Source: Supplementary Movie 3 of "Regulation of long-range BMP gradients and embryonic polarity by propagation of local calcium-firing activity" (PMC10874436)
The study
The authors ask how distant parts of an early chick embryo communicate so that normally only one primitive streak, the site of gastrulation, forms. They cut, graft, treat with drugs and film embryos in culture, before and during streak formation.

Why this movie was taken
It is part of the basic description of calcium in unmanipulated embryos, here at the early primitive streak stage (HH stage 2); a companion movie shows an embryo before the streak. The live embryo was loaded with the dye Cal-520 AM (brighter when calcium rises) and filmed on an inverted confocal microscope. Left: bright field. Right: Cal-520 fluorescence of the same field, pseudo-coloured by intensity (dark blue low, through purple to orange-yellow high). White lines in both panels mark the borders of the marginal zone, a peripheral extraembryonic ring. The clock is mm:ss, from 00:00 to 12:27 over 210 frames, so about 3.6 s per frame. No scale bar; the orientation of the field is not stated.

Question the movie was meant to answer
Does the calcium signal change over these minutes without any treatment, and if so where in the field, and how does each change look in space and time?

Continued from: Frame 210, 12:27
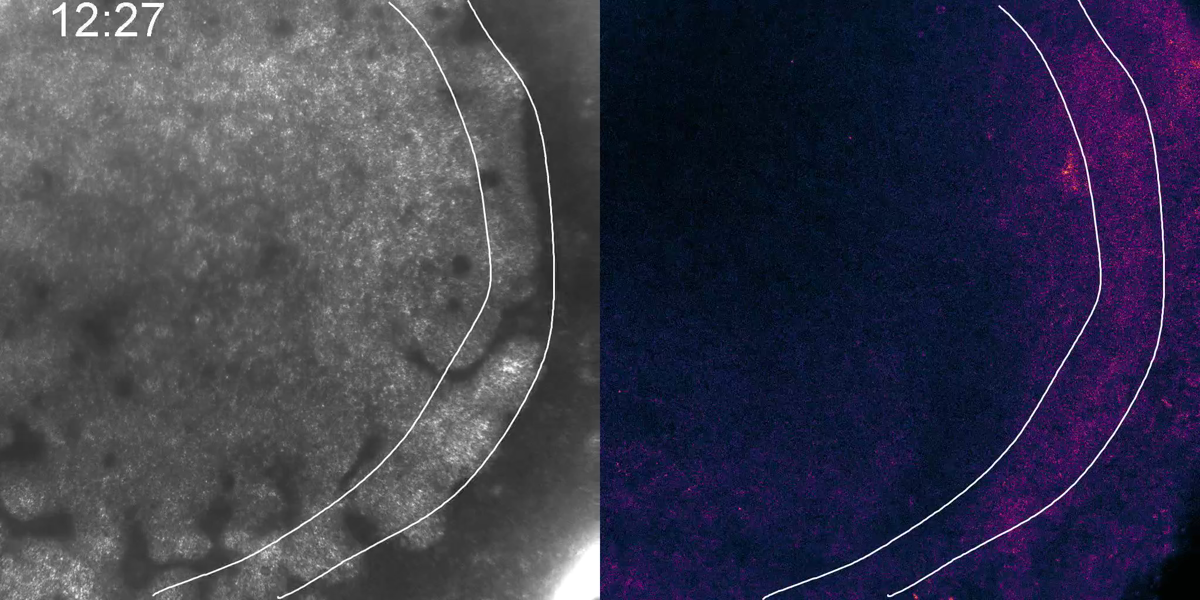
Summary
The early-streak chick embryo is a thin sheet, with the marginal zone ringing the area pellucida. In other epithelia, such as the fly wing disc, IP3 receptors release calcium from the endoplasmic reticulum and gap junctions can pass the signal on (PMC8601605); none of this is tested here. Cal-520 stays brighter along much of the marginal zone, and along the pellucida edge beside it, throughout. That may reflect higher resting calcium, dye loading or thicker tissue; a slow dimming everywhere is probably bleaching. Over this steady signal, small groups of cells fire about forty clear, brief transients. Strong ones start at 01:54, with two sites at once; a lull lasts until 03:30, then firing continues to the end, with the tightest burst at 08:39 to 08:42. One area opaca site rises repeatedly, roughly once a minute, from 00:54 to about 12:06. Meanwhile the marginal-zone tissue slides steadily along the ring, by about a fifth of its width, while the centre of the pellucida hardly moves. No travelling calcium wave appears.

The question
Yes, calcium signal changes without treatment. The changes are compact clusters in the marginal zone, at both its borders, in the area pellucida and, less often, in the area opaca. Per unit area the ring fires about four times as often as the pellucida as a whole. Each cluster usually reaches near full size within one frame, about three seconds, and fades in place within about 15 seconds; the area opaca site stays high longer, about 20 seconds or more. The frames at 01:54, 04:12, 06:33, 08:42, 09:12, 11:03 and 12:27 show clusters; 02:06 and 05:00 show the repeating site. Some clusters fire together, as at 01:54, 07:45 and 08:39, but near-coincidences in space and time are not clearly more common than chance would give. Spread faster than one frame, or along processes too thin to see, cannot be excluded; the last cluster's fate is unknown; and one field cannot show what the signals do or how they relate to the streak.

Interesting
First, the area opaca site fires about ten times, usually 50 to 90 seconds apart, while its neighbours stay quiet. It could be an oscillating cell or a stressed one; I am confident of the recurrence, not the cause. A viability dye, then blocking IP3 receptors, would help separate these.

Second, transients stay in compact clusters, and a few places fire twice, such as the outer border at 04:12 and 07:36. These may be a few coupled cells, with calcium, IP3 or ATP falling below threshold beyond them. I am confident of the confinement, but unsure how many cells take part. Membrane labelling with faster imaging, then separate gap-junction and ATP-receptor blockade, would test this.

Third, the ring tissue flows. Both the Cal-520 texture and the lobed masses move along the marginal zone at about two hundredths of its width per minute, a cleft widens at the bend, and the area opaca moves less and partly outward. Because the centre stays still, stage drift cannot explain it. In other work, two counter-rotating epiblast flows converge on the posterior midline while the area opaca expands outward (PMC7511600), so this may be part of that flow; the orientation is not stated, and culture stretch is possible. The movement is clear, its cause uncertain. Filming the whole disc, with and without myosin inhibition, would test it and show whether firing cells move differently.

